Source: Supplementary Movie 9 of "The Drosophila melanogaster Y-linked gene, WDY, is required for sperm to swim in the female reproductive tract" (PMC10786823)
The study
The authors made CRISPR mutants of WDY and compare their sperm with control sperm in several regions of the male and female reproductive tracts.

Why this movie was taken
It is the control (non-mutant WDY) recording for one region of the male tract, the ejaculatory duct; matching movies cover other regions and the mutant. Which control line was filmed is not stated. Sperm heads carry Protamine-GFP, shown here in grey; sperm tails are not labelled. The tract was dissected into 15 µl PBS and mounted with spacers so that the coverslip did not compress it. Single fluorescence view, made by screen-recording the microscope preview window and converting to 60 frames per second (301 frames, about 77 distinct, so many frames repeat). No clock or scale bar is printed. The very bright structure at the right is not identified by the paper.

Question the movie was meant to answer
What, if anything, do the labelled sperm heads do inside the ejaculatory duct over a few seconds, and does it differ between heads or places?

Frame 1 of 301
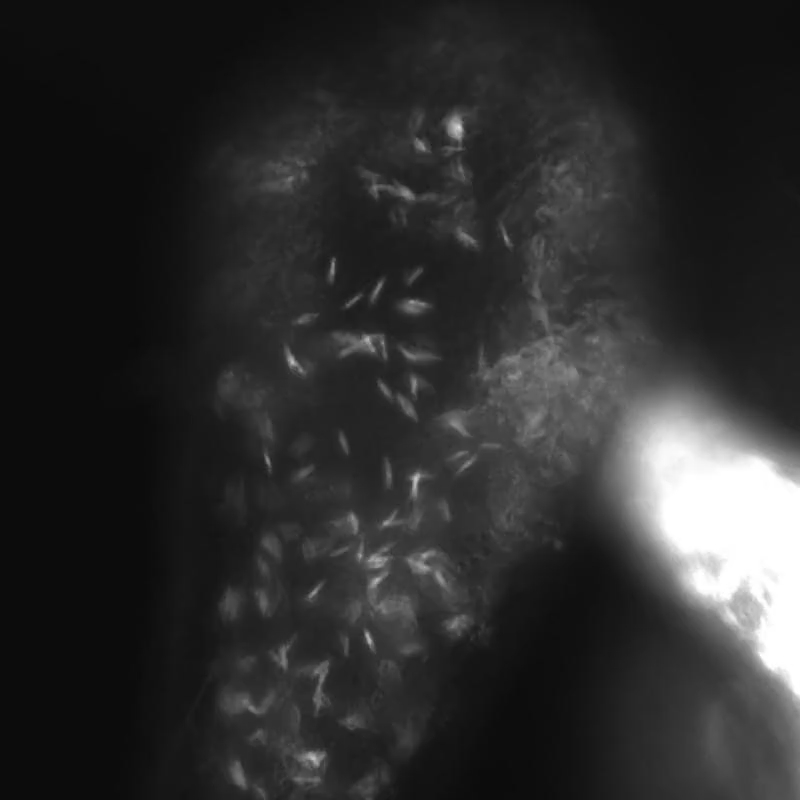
The ejaculatory duct is a muscle-wrapped secretory tube that carries sperm from the seminal vesicles, mixed with accessory-gland fluid, toward the ejaculatory bulb during mating. Each Drosophila sperm is nearly 2 mm long, almost all of it tail. The needle-shaped head, roughly 10 µm, holds DNA packed with protamines, so Protamine-GFP marks only the nucleus. A flagellum drives the cell by sending bending waves along its axoneme, but the tails are unlabelled here, so their activity has to be inferred from how they drag or swing the heads. The test is whether non-mutant sperm are already active in this region of the male tract, as a baseline for the WDY mutants.

At the start, dozens of separate heads lie inside the duct, sparser in its middle stretch and more crowded toward the lower end. They point in many directions rather than lying in parallel bundles, which suggests individualised sperm whose long tails probably fill the dark space between them. Some heads are crisp slivers, while others are broad, forked or fan-like; these could be overlapping, out of focus or swinging during exposure. The diffuse mottled signal along the flank is probably duct tissue. One frame cannot separate beating sperm from still ones.

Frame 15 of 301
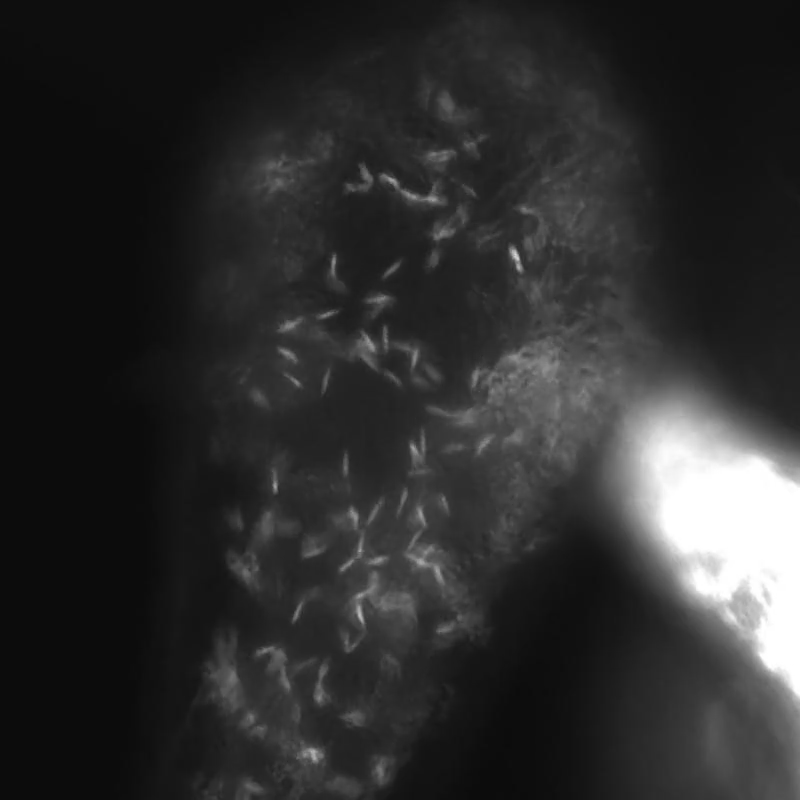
The sperm in the duct are already motile: within about a quarter of a second (if playback is real time), many heads slide roughly one head length, mostly along their own long axis. Neighbours in the upper-middle stretch move in opposite directions, one down and away from the flank while the two beside it go up and toward it. Just below, several heads run in file along a curved path around the dark centre. Meanwhile the mottled flank tissue stays nearly in place.

Duct contraction or bulk fluid flow would carry neighbours the same way, so these opposed paths point to flagellar beating. Each head is probably drawn or pushed along the track of its own long, unlabelled tail, and files could form where tails run side by side. Motility is uneven: one upright head above the middle barely shifts, and part of the crowded lower cluster also stays put, perhaps held by tangled tails. Which end leads cannot be seen.

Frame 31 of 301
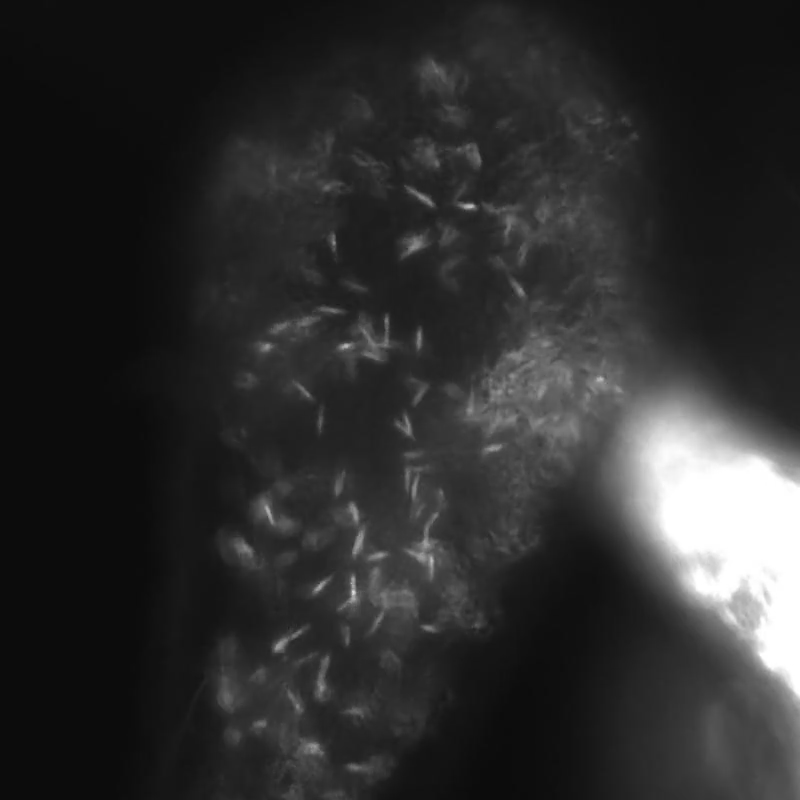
The sperm keep travelling, and around the dark centre they form an orderly circuit. Heads above it stream sideways and then down the far side in a curved file. One on that side advances more than a head length, while those on the flank side climb. Near the top of the duct, two heads follow each other toward the flank, and an upright head along the flank slides the opposite way to another across the lumen.

Movement is mostly lengthwise and fairly steady, with little side-to-side swing, so each head probably follows its sperm's own long tail. A loop of aligned, beating tails could route the circuit. A local eddy could also turn heads, but one upright head barely creeps while its neighbour climbs nearly twice as far, so flow alone fits poorly. Crossed heads in the lower cluster still hardly move.

The flank patch stays in place but its fine texture changes, so it may include moving, out-of-focus sperm as well as tissue.

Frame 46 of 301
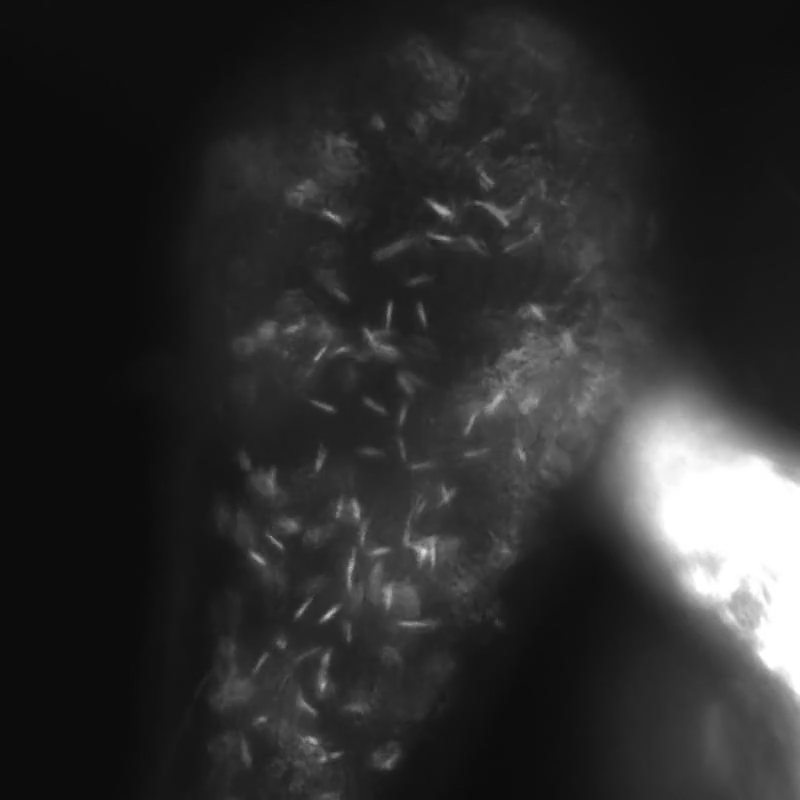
The sperm keep swimming, and some now leave the loop and cross the dark centre. On its far side, one head turns from steep to nearly sideways as it heads inward. From the flank side, one arm of a crossed pair separates and backs toward it, on almost the same line but in the opposite direction. Just below, a sideways head also moves in by more than a head length, while an upright one continues down the far side. The circuit I described is therefore not a closed lane, and the centre probably holds unlabelled tails.

Opposed travel along one line again argues against bulk flow and fits tails sliding past each other. Heads turn gradually as they advance, as if following curved tail paths; near the top, several now form an arch across the lumen.

Another head slips into the flank patch and blurs, supporting sperm there. In the lower cluster, some heads shift beside others that hardly move, so any restraint is local.

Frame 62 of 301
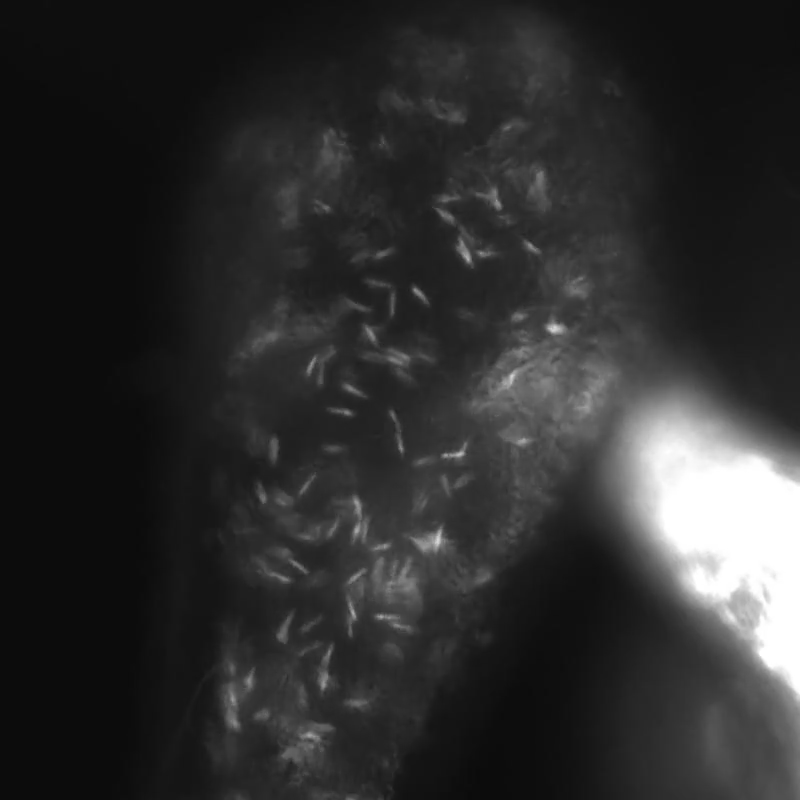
The sperm now look like two-way traffic through a shared mesh of tails. In the dark centre, two upright heads close on each other along one line, overlap, then separate again. They probably pass, though meeting and reversing would look similar. Beside them, two nearly parallel heads slide in opposite directions, one inward and the other outward and up. Higher, a sideways head moves more than a head length across the duct, above an upright pair that climbs more slowly. Local flow could not easily produce such close opposed paths, so individually beating tails remain the best explanation.

The arch near the top has broken into a loose ring of differently angled heads, so these alignments last only a fraction of a second; the earlier circuit was probably also passing order rather than a fixed route. At the flank patch, one head swings from steep to nearly sideways with little net travel, perhaps turned by a bend in its tail. The fan-like group in the lower cluster still holds its place while heads nearby move.

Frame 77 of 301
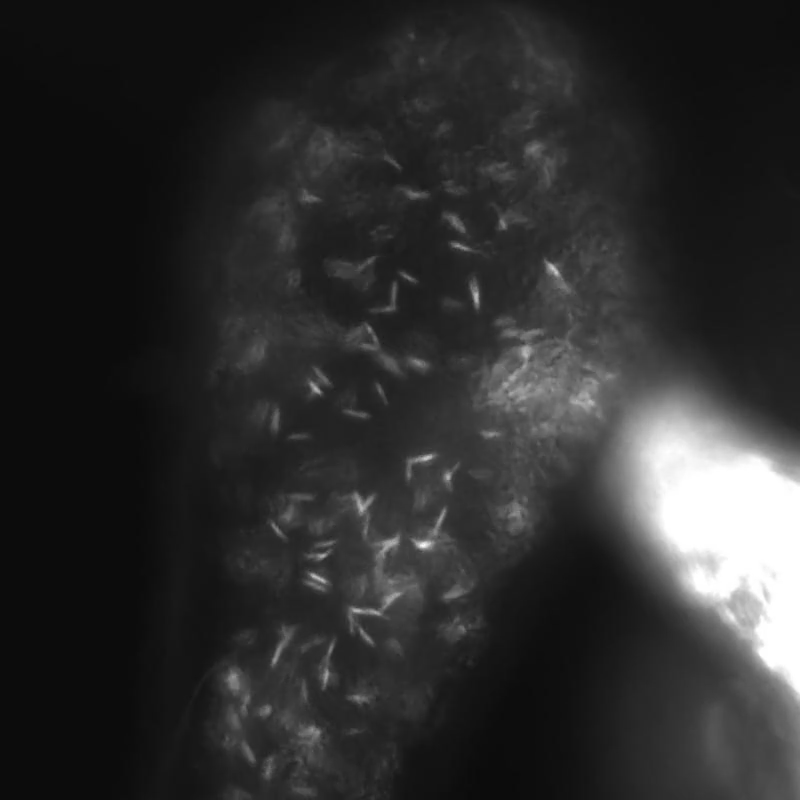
The sperm in the centre keep beating along separate tracks, and the two heads that met there are now clearly parting. One climbs while the other descends, each by about one head length at a fairly even pace and with little swing. That steadiness fits sperm following their own tails, though it still cannot separate passing from reversing. Toward the far side, one sideways head slips slowly inward while heads just above and below it move outward. Such closely spaced opposite motion again argues against bulk flow.

Speed also differs between neighbours: above the flank patch, a head descends more than its own length and seems to speed up midway, while an upright head across the lumen creeps up by only about half its length.

The lower cluster is loosening in places. A comb of parallel heads gives way to oblique, crossing ones, and one arm of the bright fan slides upward while its base stays. I earlier stressed that this fan held its place; any restraint is probably temporary, as shifting tails grip and release neighbours.

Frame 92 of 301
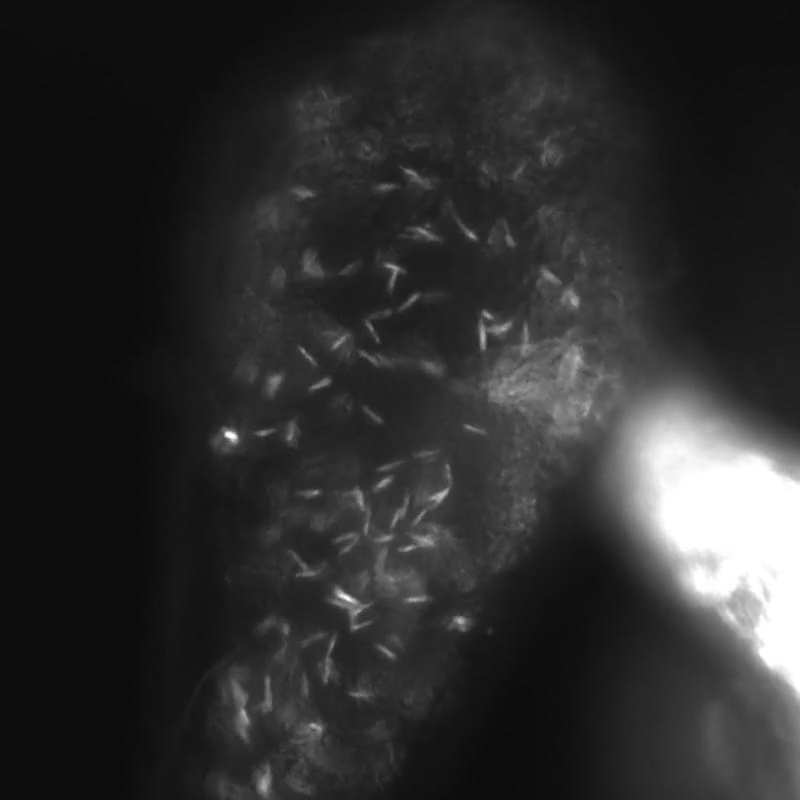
The sperm keep swimming smoothly, and the pair that met in the centre can be followed as it parts further. The descending member slides on down by more than its length, while the climbing one rises about as far, turning a little toward the far side, so the two end about six head lengths apart. Both have held their direction since the contact, which favours passing over reversing, although identical heads leave some doubt.

Opposed traffic along separate tails continues elsewhere. Beside the flank patch, an upright head descends about one and a half head lengths while its neighbours move inward or upward. On the far side, one head slides outward while another just behind it descends. In the dark gap, a nearly sideways head slides toward the flank by about its length and tilts upward as it goes, as if following a curved tail; the slow upright head beside it creeps up by little more than half its length and meets a sloping head in a T.

At the far edge of the duct, a faint blur sharpens into a compact bright spot. This is probably a head, or a few, turning end-on or into focus, so its Protamine-GFP stacks along the line of view; debris or a fluorescent cell fragment also remains possible.

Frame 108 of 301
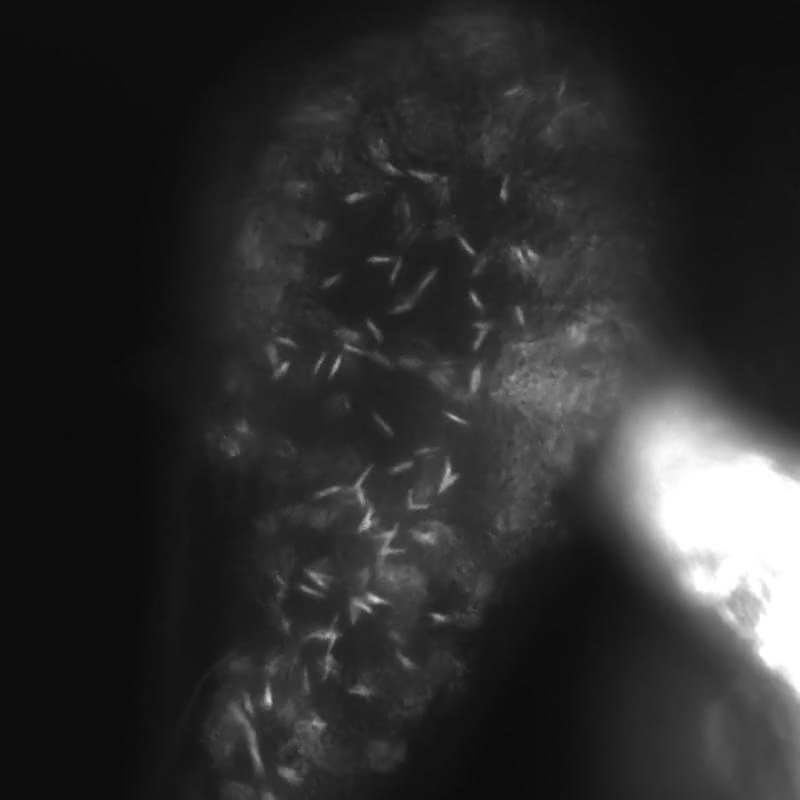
The sperm keep beating independently, and here two can be followed past each other. On the far side, one slanted head slides outward and down while another climbs inward, swinging steeper, until they lie side by side; a third beside them moves outward. Opposite travel on nearly touching tracks fits separate tails threading one mesh, and makes passing more plausible for the earlier centre pair.

Motility is still uneven. The upright head beside the flank patch descends about one and a half head lengths, while two sloping heads in the dark centre creep by less than one. Above them, one arm of a V slips away toward the flank and lines up with another head; the other arm stays, so heads that look joined need not be.

The compact bright spot at the far edge breaks into dim slivers late in the interval. This favours a few heads that briefly overlapped or stood end-on, over debris. In the lower cluster, the arc of heads refolds and the fan changes shape nearly in place, probably as local tail bends shift.

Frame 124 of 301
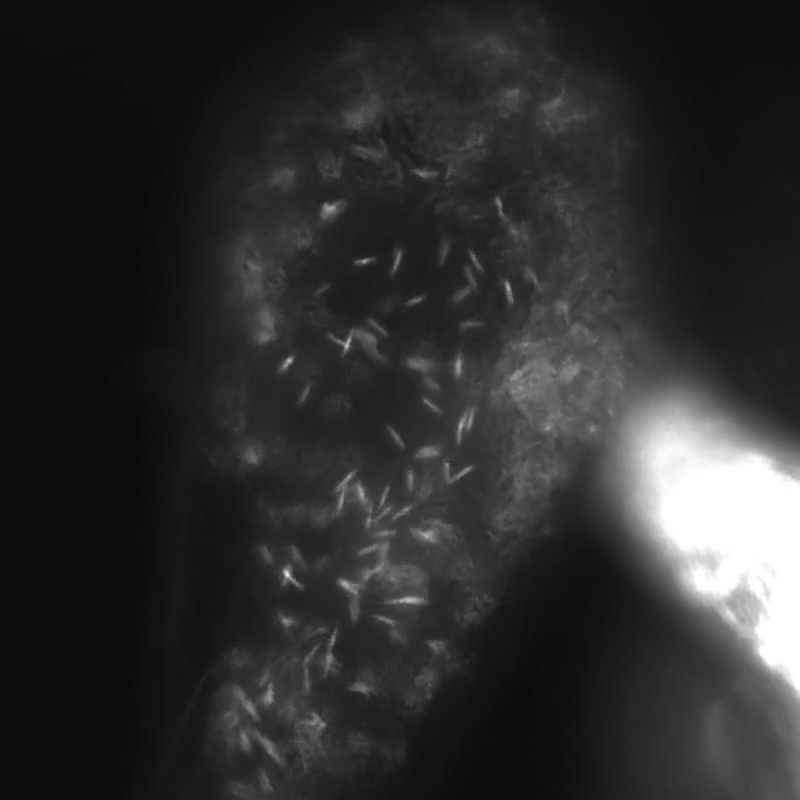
The sperm keep threading past one another, and the clearest case yet is an upright pair in the far-side part of the dark centre. At first they lie almost touching and parallel; then one climbs and the other descends, each by about a head length or more at a steady pace. A fluid stream would carry both the same way, so each is probably driven by its own flagellum along its own tail's path.

The same traffic brings heads together. Below the flank patch, the descending upright head travels well over its own length, while another seems to leave a fork below and climb until they lie side by side. The climbing member of the first pair briefly makes a cross with a sideways head.

Of the two sloping heads that crept earlier, one now climbs clear while the other hardly shifts, so slowness is not a fixed trait of a sperm. In the lower cluster, a long streak resolves into separate heads, further evidence that crowding there does not hold sperm permanently.

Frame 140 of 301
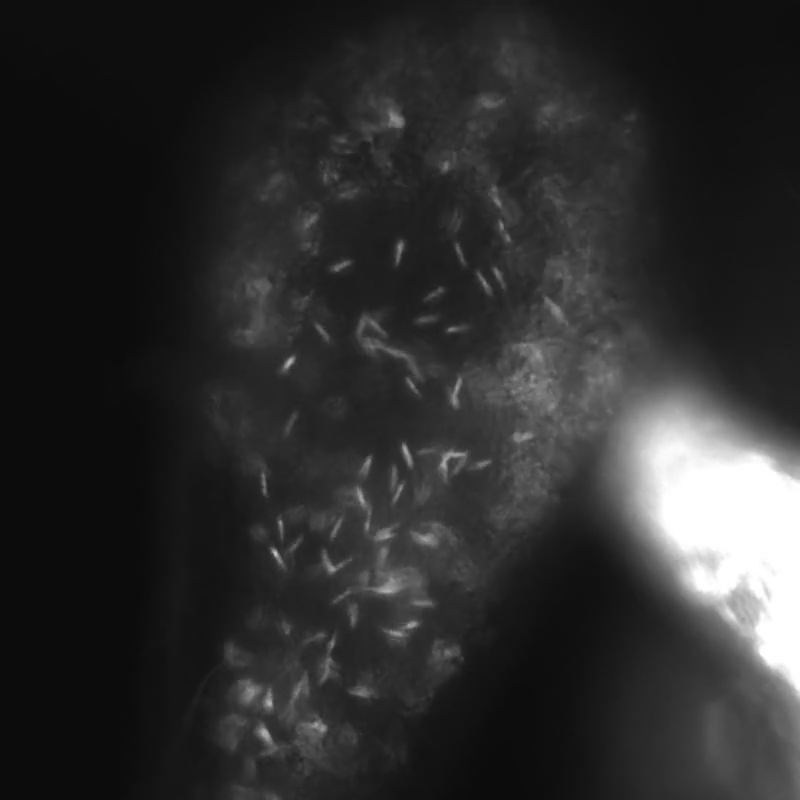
The sperm keep threading through their tail mesh, and contacts between heads remain brief. The pair that came side by side below the flank patch crosses, then parts: one seems to keep climbing until it overlaps a descending head as a curved streak that opens into a fork, while the other continues down into an angular group. On the far side, the crossed pair also separates, its upright member climbing and its sideways member steepening outward.

Other sperm fall into line. Between these pairs, separate heads close up into a sloping, nearly continuous chain, probably where tails briefly share a path. No single stream explains this, since one far-side head hardly shifts while its neighbour descends over a head length.

Along the far edge, a hazy spot sharpens into an upright sliver that slides downward, probably a head coming into focus. In the lower cluster, the bright cross opens and several oblique heads blur, so sperm there also tilt or change depth.

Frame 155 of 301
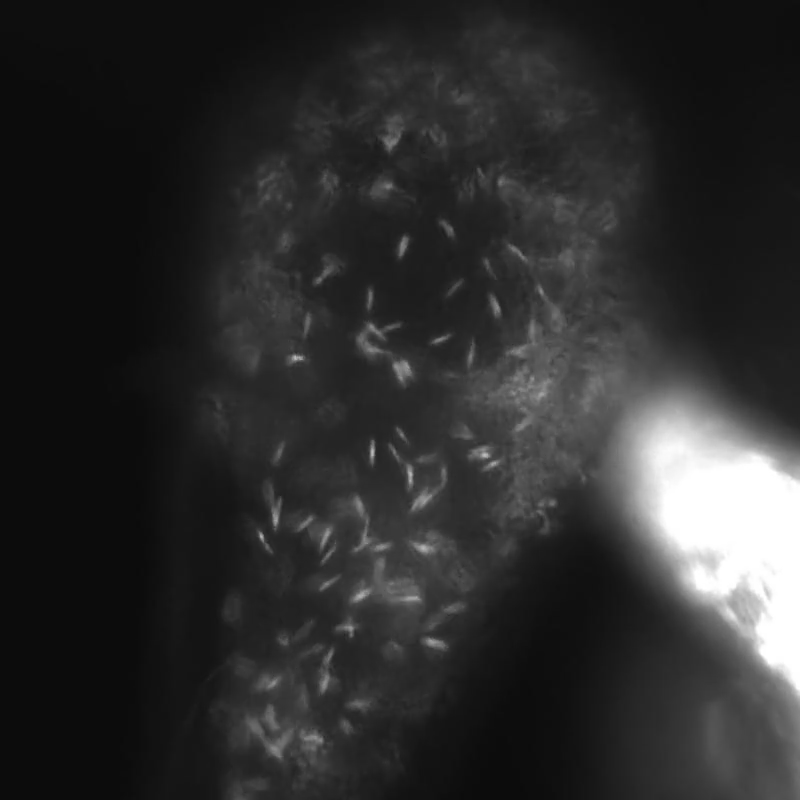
The sperm keep disentangling and re-meeting as each follows its own track, and the fork below the flank patch now resolves into two independent cells. One arm climbs and the other slides down toward the patch, ending more than two head lengths apart. This favours two heads overlapping in passing and again fits separate beating tails.

The same traffic also brings sperm together. Along the far edge, one head descends by about its own length until it forms a V with another that climbs more slowly; a third below also edges upward. In the dark centre, the sloping chain breaks up as a lower head backs into its end, leaving a compact, fan-like patch. It was thus a momentary alignment, probably of neighbouring tails.

In the lower cluster, another V separates and a broad sideways streak breaks into shorter heads, while a bent pair just above nearly holds its place. One upright head high in the lumen also barely shifts, so motility stays uneven even outside the crowd.

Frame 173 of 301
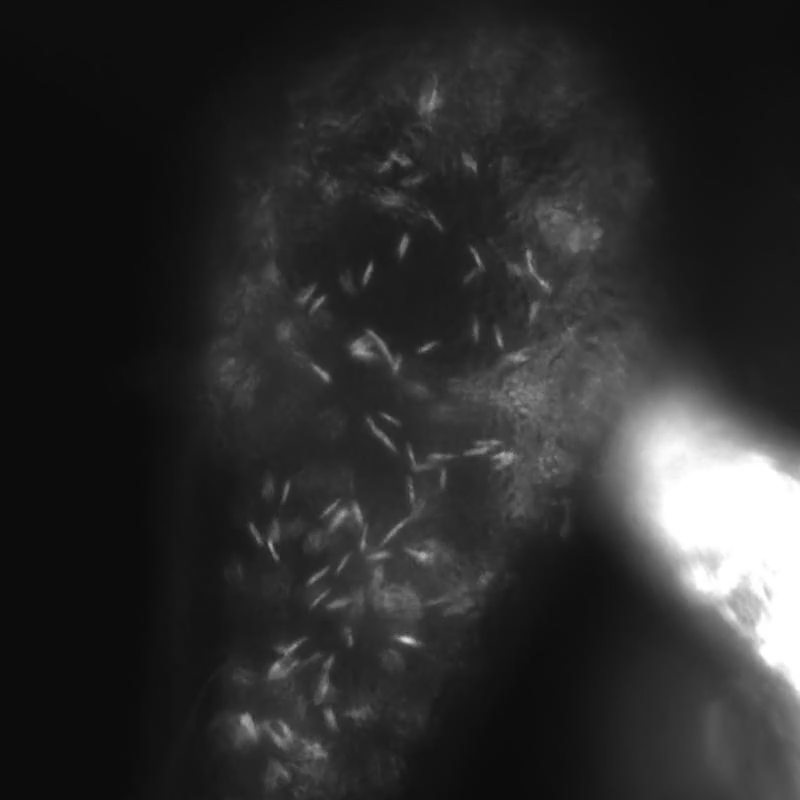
The sperm keep swimming on separate tracks, and two upright heads beside the flank patch give another clear example. One descends by just over a head length while the other climbs by nearly as much, until they lie side by side. Just above them, two heads sloping up from opposite sides converge into a V; closer to the flank, a descending head and a climbing one run into a single bright streak, then show separately again. Flow could hardly bring such near neighbours together from opposite ends, so each probably follows its own beating tail.

On the far side, a compact bright spot lengthens into one sliver that slides inward and steepens, strengthening the view that such spots are heads seen partly end-on.

In the dark centre, the fan-like patch loosens into a curved file and a faint blur. Below it, one head leaves the angular group, sliding down and away by more than its length, while the upright head beside it hardly moves. The upright head high in the lumen also stays put. New slivers near the top may reflect sperm changing depth or a slight focus shift.

